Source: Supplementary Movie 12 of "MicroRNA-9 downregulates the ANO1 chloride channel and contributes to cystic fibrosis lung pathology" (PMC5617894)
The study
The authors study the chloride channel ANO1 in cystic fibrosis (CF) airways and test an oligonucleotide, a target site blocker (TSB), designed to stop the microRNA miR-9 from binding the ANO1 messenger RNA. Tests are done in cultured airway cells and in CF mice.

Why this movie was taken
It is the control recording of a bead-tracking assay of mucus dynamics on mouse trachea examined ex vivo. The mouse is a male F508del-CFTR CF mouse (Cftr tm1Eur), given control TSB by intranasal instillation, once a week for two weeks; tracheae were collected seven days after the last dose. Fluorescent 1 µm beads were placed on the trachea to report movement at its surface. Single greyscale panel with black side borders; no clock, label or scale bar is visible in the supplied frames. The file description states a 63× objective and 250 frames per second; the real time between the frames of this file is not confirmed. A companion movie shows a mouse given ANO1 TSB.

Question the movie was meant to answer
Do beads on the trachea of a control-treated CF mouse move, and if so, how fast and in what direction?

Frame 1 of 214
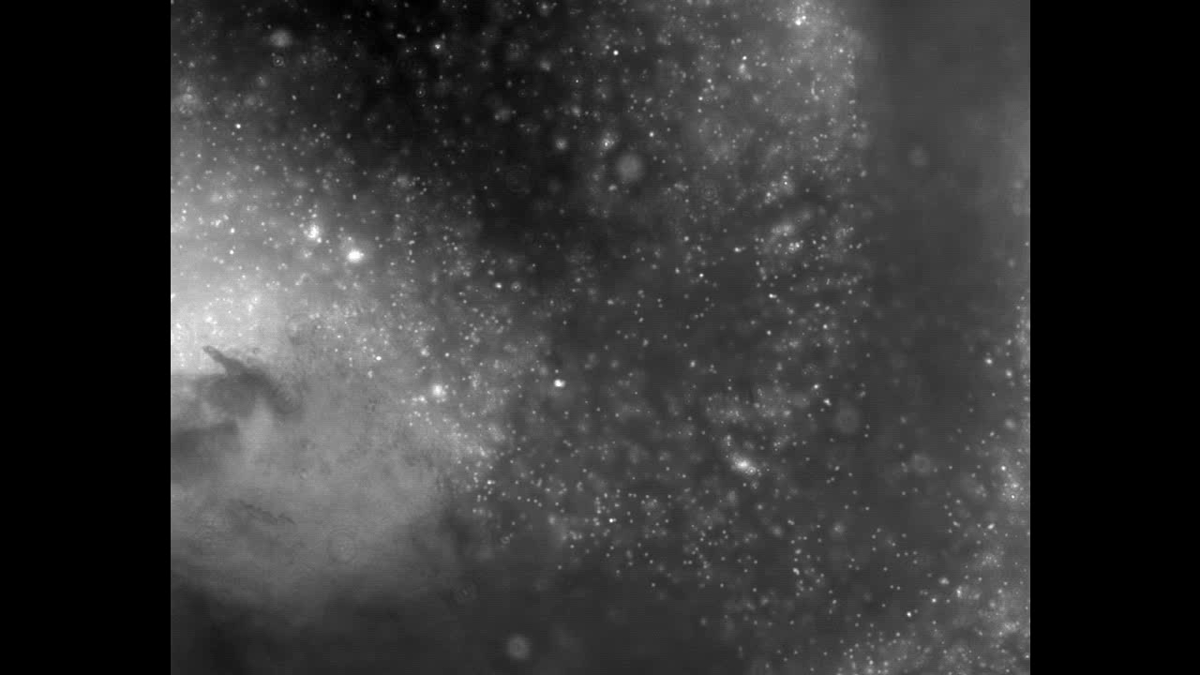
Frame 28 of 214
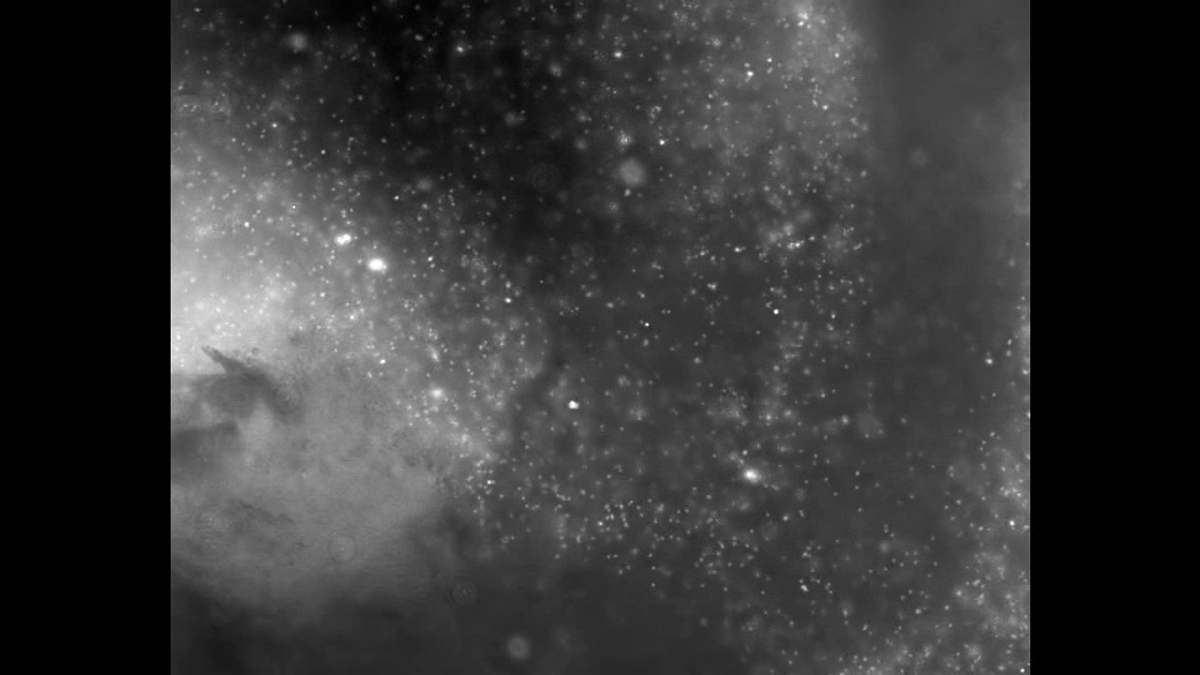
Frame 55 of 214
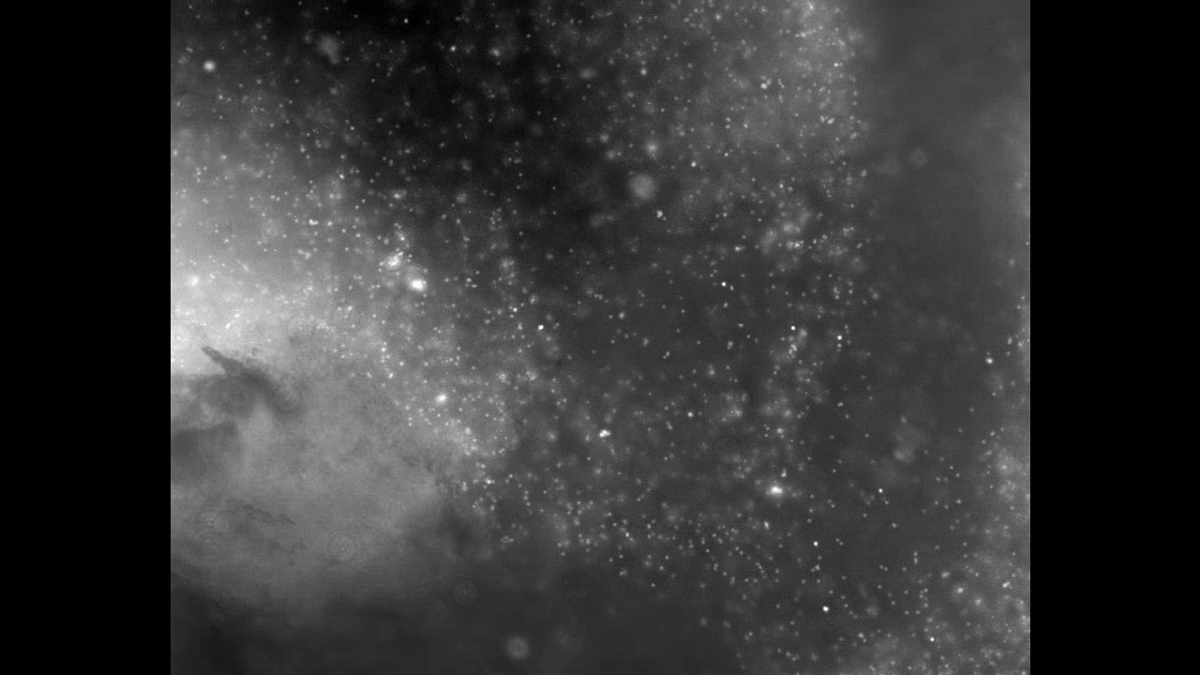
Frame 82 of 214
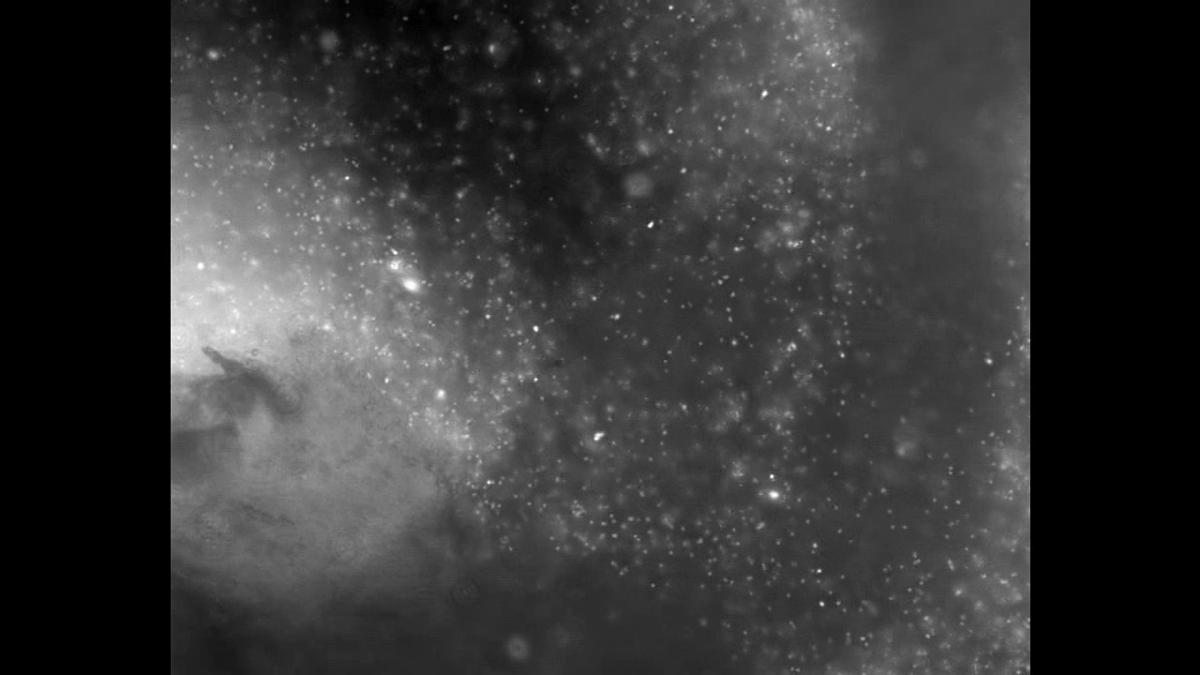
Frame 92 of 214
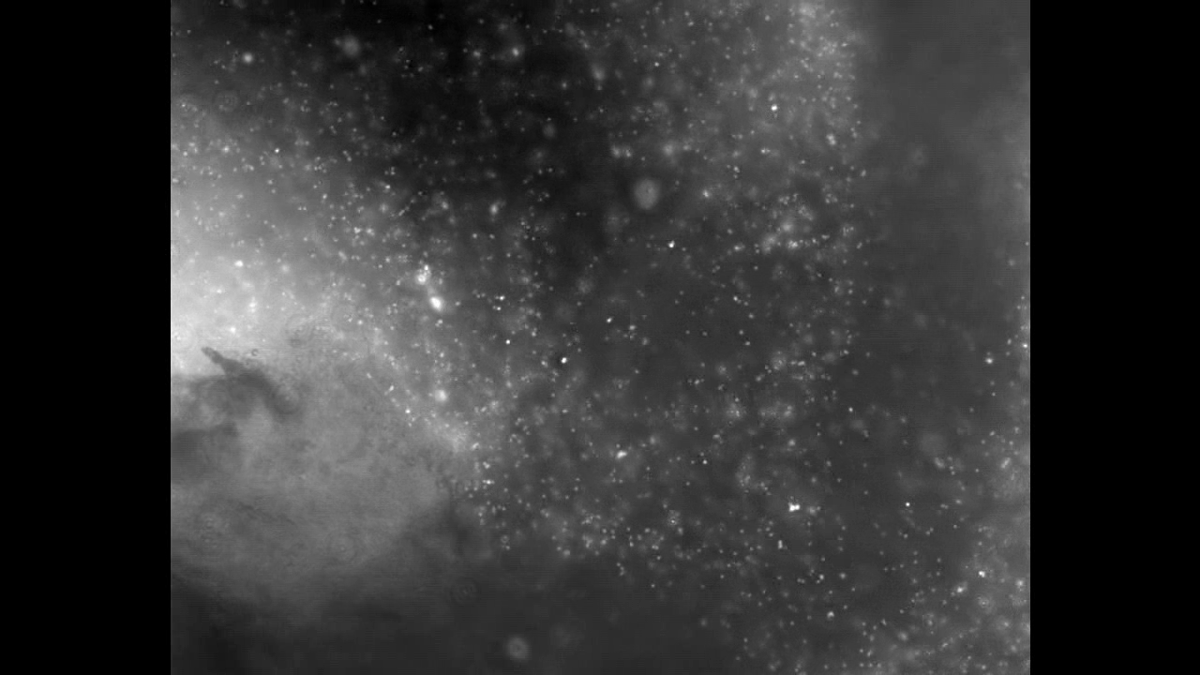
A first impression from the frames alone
Widely spaced clumps advance and recoil together while neighbouring beads wander as in a liquid. Seen: clumps across the preparation start, stall and slip back nearly together (around frames 20-25, 56-63, 95-96, 153-154, 179-183 and 192-193). Earlier notes also found neighbouring single beads spreading in proportion to elapsed frames. Known: a simple viscous liquid stores no elastic strain, whereas 1 µm beads in concentrated mucus are increasingly held back. Inference: the beads may float in liquid dragged by an unseen elastic sheet tethered to tissue. The alternative is pulsing bulk liquid, which needs no mucus elasticity. If the first is true, the beads report the liquid and only indirectly the mucus, which would change how the assay is read.

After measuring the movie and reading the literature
Tracheal beads ride a pulsing, back-slipping liquid
In one recording of a mouse trachea, drifting beads and clumps across the field stop and slip backwards together while most beads also jitter freely as in a liquid, which fits liquid pushed unevenly to and fro better than a stretched elastic sheet of mucus, although mucus itself was not imaged.

What cannot be tested comes first: mucus and cilia were not imaged, so what drives the motion is unknown. This is one preparation from one recording.

The stop-and-go motion is real. In 36 of 213 steps at least seven of eight separate regions go backward together; the shifted null reached 2. Four of four clumps reverse with them. Tissue stays still, so this is not stage motion. The largest setback is about 10 px, in a region that advances over 300 px. Some of the frames the first reader listed hold only in part.

The contrast between clumps and beads is half right. Beads recoil too, and stay correlated hundreds of pixels apart. On top of this they jitter. In 473 of 722 bright-bead segments, those moving with the flow, spread grows in proportion to time (exponent 1.00); removing neighbours' residual motion gives 1.03. Simulated caged beads gave 0.61. Two cautions: simulated free beads gave 0.91, so leftover flow may hide mild sub-diffusion, and 194 slow segments gave 0.85, consistent with wall contact.

Is the push elastic? Stored strain should make advance more likely to be followed by retreat; here advance follows advance. None of 197 toy elastic settings with a similar share of backward steps reproduced both measured memories, and recoil size is unrelated to the preceding advance in 26 events. Backward flow mirrors forward flow in direction (cosine -0.97), though its relative size varies from 0.35 to 0.65 between regions. My simple persistent-drive model also underestimates one memory (0.09 against 0.26). On balance I favour liquid pushed by an unsteady driver, about 80%. Ciliary bursts, bath movement and slowly sampled vibration cannot be separated, and a hidden tethered sheet stays possible at about 10%.

None of the three other bead movies shows a backward whole-field step, but their sampling differs, so the pulsing may belong to this preparation.

The paper reports only mean bead speed. Movie 13 carries a clock of about 1.08 s per unique image and a 0.505 um per pixel bar, not 250 frames per second at 63x. In Movie 12 bead diffusion would be too fast for water at 250 frames per second. That the published speeds rest on a wrong interval is my inference.

Retrograde recoil in CF airways is known from pigs, and beads as tracers of cilia-driven liquid are known. What remains is modest: in this control movie the moving beads report liquid, and mucus only indirectly.

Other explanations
1. Unseen tethered elastic mucus sheet dragging bead-laden liquid (first reader): about 10%. For: CF pig microdisks recoil on mucus strands (PMC9060506); all clumps and beads reverse together. Against: 0 of 197 toy settings fit, recoil does not scale with advance, small setbacks against long net advance. Not excluded: mucus was not imaged.
2. Moving beads held in an elastic gel: about 3%. Against: no caging. For: the 194 slow segments are slightly sub-diffusive (0.85), which wall contact also explains.
3. Stage, camera or tissue movement: under 2%. Burr and stuck tissue stay still.
4. Shuffled, repeated or irregularly timed frames: under 3%. No duplicates; reversals last up to 5 frames; fast-region residual steps show no negative memory. Irregular timing alone cannot reverse sign.
5. Within the liquid reading, uneven cilia versus bath movement versus aliased vibration: untested and not separable here.

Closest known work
Nearest: PMC9060506 (opened, passages): in CF pigs microdisks abruptly recoil, in 71% of animals after saline; a mucin-reducing agent largely removed it. Same: forward travel broken by retrograde steps in CF airway. Differs: centimetre-scale recoil of disks on gland strands, versus few-pixel field-wide pulsing of diffusing 1 um beads.
PMC5510807 (opened, passages): micro-beads as tracers of Newtonian, cilia-driven flow of water over nasal cells. Same principle; field-wide reversal not in the passages read.
PMC2654158 (opened, passages): beads on submerged mouse trachea, 38.9 um/s baseline; no continuous mucus layer seen after the experiments. Recoil not in the passages read.
PMC13345036 (opened): microparticle transport on pig trachea; my recoil and backward searches found no passage.
PMC9453173 (abstract only): microdisk recoil in CF pigs again.
Left as new: only the measured whole-field reversals with free bead diffusion, in one CF mouse recording.

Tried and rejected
Local-median subtraction gave apparent superdiffusion (up to 1.5) because of shear and because many long dense-field tracks did not share the flow; replaced by per-bead regression with sparser bright beads. First analysis of Movies 13, 6 and 7 was spoilt by repeated frames and redone on unique frames. A single elastic toy setting was replaced by a 324-setting sweep. Matching Fig. 7c maps to the movies by eye was inconclusive and is not used.

